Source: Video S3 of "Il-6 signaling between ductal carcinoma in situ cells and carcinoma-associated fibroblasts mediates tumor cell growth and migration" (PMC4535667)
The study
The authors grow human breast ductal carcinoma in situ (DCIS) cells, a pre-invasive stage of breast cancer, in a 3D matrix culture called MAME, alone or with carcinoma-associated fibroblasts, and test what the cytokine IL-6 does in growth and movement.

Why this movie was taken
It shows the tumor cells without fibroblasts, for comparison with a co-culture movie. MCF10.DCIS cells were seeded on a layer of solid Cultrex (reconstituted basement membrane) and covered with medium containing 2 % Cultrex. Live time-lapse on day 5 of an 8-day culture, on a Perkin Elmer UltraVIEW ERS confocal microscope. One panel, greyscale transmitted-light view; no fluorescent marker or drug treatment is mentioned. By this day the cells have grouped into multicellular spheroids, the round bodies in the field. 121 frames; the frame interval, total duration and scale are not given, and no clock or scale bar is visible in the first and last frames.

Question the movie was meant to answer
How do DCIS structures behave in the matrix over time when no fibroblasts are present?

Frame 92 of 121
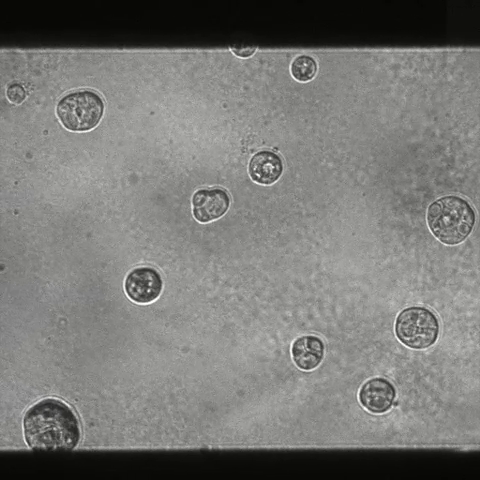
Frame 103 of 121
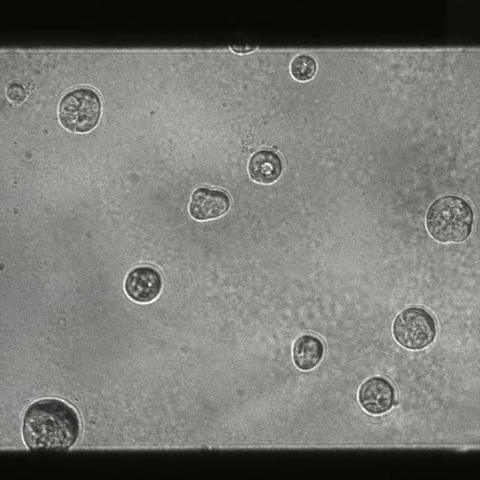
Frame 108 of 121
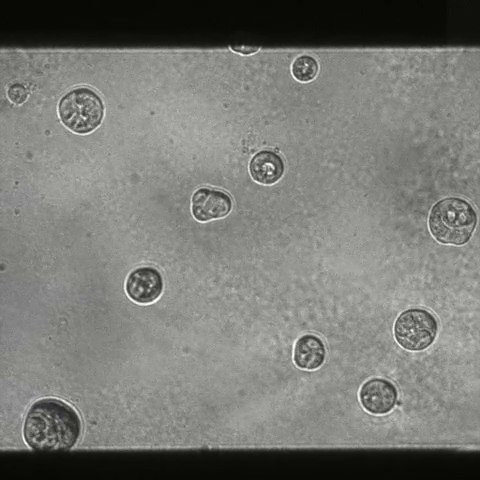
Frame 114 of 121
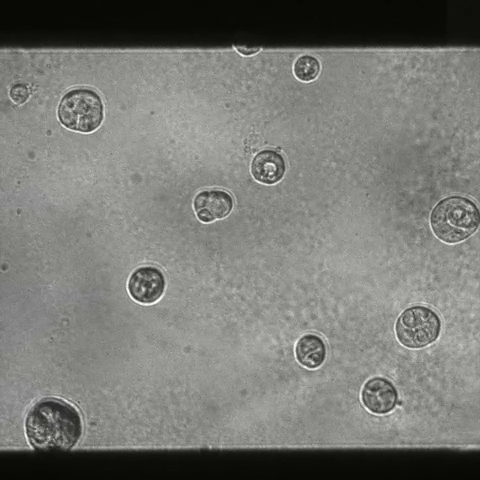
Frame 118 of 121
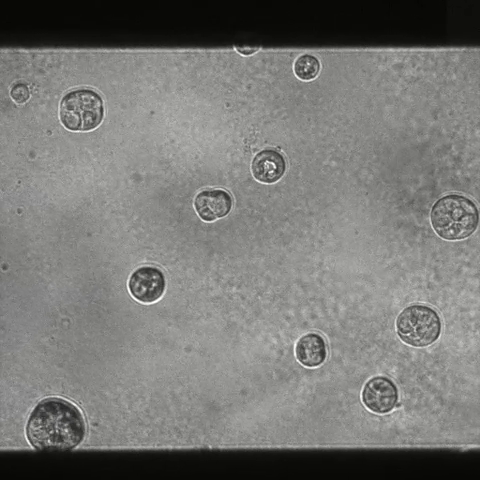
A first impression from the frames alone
A long-static spheroid switches on in-plane rotation late in the movie. Seen: for most of the movie this spheroid reshapes contacts and shows little net in-plane turn, then from about frame 92 it turns clockwise, carrying its boundaries and bright bodies with it (my estimates: about 2° rising to about 4° per frame). Its neighbours were already rotating under the same medium and matrix, so the switch is local. Inference: the cells may have reached a common direction of crawling, or an already turning spheroid tilted its axis into the imaging plane. Rotation in mammary acini is known; catching an onset without treatment is more useful, because it could show what breaks the balance between competing cells.

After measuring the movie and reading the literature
A tumour cell ball abruptly starts spinning
One of nine tracked balls of early breast cancer cells, after shuffling for about 95 frames with little net turn, began turning clockwise as a whole within about five frames, while the ball next to it was already turning and two static bodies in the same view stayed still.

What cannot be tested comes first. The movie is one unlabelled focal plane, so the 3D rotation axis, single-cell velocities and the trigger are out of reach, and the one other time-lapse is too poor to serve as a repeat. The general test of the most attractive trigger, rounding up of the body, was positive in only 1 of 9 bodies.

What is seen. Small balls of mammary cells in basement-membrane gel often rotate because their cells crawl in a common direction. One of nine tracked bodies, the far-right spheroid, was filmed going from little net motion to whole-body turning. For about 95 frames its cells changed contacts, parts of the rim crept in opposite directions, and net turning stayed below about 1 degree per frame. It was drifting slightly anticlockwise at frames 88-94. The sign flipped at 95, and from 99 it turned clockwise at about 3 degrees per frame to the end. Two measurements agree, injected rotations are recovered and static bodies read zero. A step at 98 explains 77% of the variance; none of 2,000 surrogates matched it. The reader had the event right, but put it too early and too gradual.

What it may mean. Interior speed about doubled and the sectors aligned, which favours cells reaching a common direction. The main rival is a hidden rotation tipped into view. Core flow was very low until frame 75, far below two neighbours that look tilted, and rim cells stayed recognisable. But core flow rose in frames 76-98 and persistence was weak in the first 30 frames, so the rival keeps about 20%.

How special it is. Steps occur in four of nine bodies, at 37, 88, 98 and 102. Three so close together has a chance probability of 0.18, directions differ and no field-wide step was found, so a local switch is likely but not proven. All four became slightly rounder across their step, yet the round static body never turned. A possible division of the bottom cell is one coincidence in proliferating structures.

Prior knowledge. The source paper reports rolling and rotation, without speed or onset in what was checked. MCF10A spheroids rotate stochastically with fluctuating order, and switch-like onset is filmed in fly egg chambers. What remains new is one well-measured start in a pre-invasive line. Two classic mammary rotation papers could not be opened.

Next: labelled nuclei in 3D, following axis and outline through many onsets.

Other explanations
1. Axis tilt: already spinning about an in-plane axis that then tipped up. About 20%. For: core drift in frames 76-98; weak early persistence; TL in the same field does look like this, with core drift falling from 0.6-0.9 to 0.25 as in-plane turning reaches about -4. Against: core drift only 0.02-0.09 px/frame through frame 75, versus 0.4-0.9 in TL and R2; rim cells persist.
2. Division or rearrangement only mimicking turning: about 5%. For: one bottom crescent cell (84-91) looks like two cells with a notch (102-108), and day-5 structures do synthesise DNA (Fig. S4). Against: turning involves the whole body to the end. As a trigger it stays open; no mitotic figure is identifiable.
3. Field-wide disturbance: about 5%. For: steps at 88, 98, 102 are close and lr1 slows near 100. Against: 3 of 4 steps falling within 14 frames has chance probability 0.18; directions differ, R2 hardly changes, dark and topsm stay still, background shows no step. So 'the switch is local' is likely, not proven.
4. Tracking, drift or edge artefact: under 2% (two methods, injected control, visible frames).

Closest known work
Nearest: PMC10039078 (opened). MCF10A spheroids tracked in 3D show 'stochastic global rotations' with angular speed and order that vary in time. Same: mammary spheroid, fluctuating coherent rotation. Left as new: one abrupt start followed in one pre-invasive MCF10.DCIS spheroid.
PMC12424739 (opened by keyword): fly egg chambers; onset filmed in 2 of 12, switch-like, constant rate within minutes; says isolated epithelial spheres do not keep a coherent axis. Different organ, species and mechanism.
PMC4686989 (opened by keyword): model in which coherent rotation sets in after a transient and synchronous, not asynchronous, division can reverse it; this weakens a single division as trigger.
PMC6514079 (opened by keyword): neighbouring intestinal organoids behave differently, one rotating while another migrates.
PMC3277511 and PMC3538193 (mammary acini rotation): could not be opened; they may already show such onsets.

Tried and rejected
- First crops cut off the spheroid top; replaced.
- Onset at 92 with a slow ramp: rejected.
- Onset unique in the field: not so for steps in general, 4 of 9. lr1 at 64 is not significant (p = 0.39).
- Roundness as a general cause: significant in 1 of 9.
- Synchrony as evidence of a shared cause: p = 0.18.
- Growth as trigger: area rises slowly, 1545 to about 1730 px2, no step at 98.
- Sector persistence as an axis test: too noisy.
- Movie S2 as repeat: too poor.

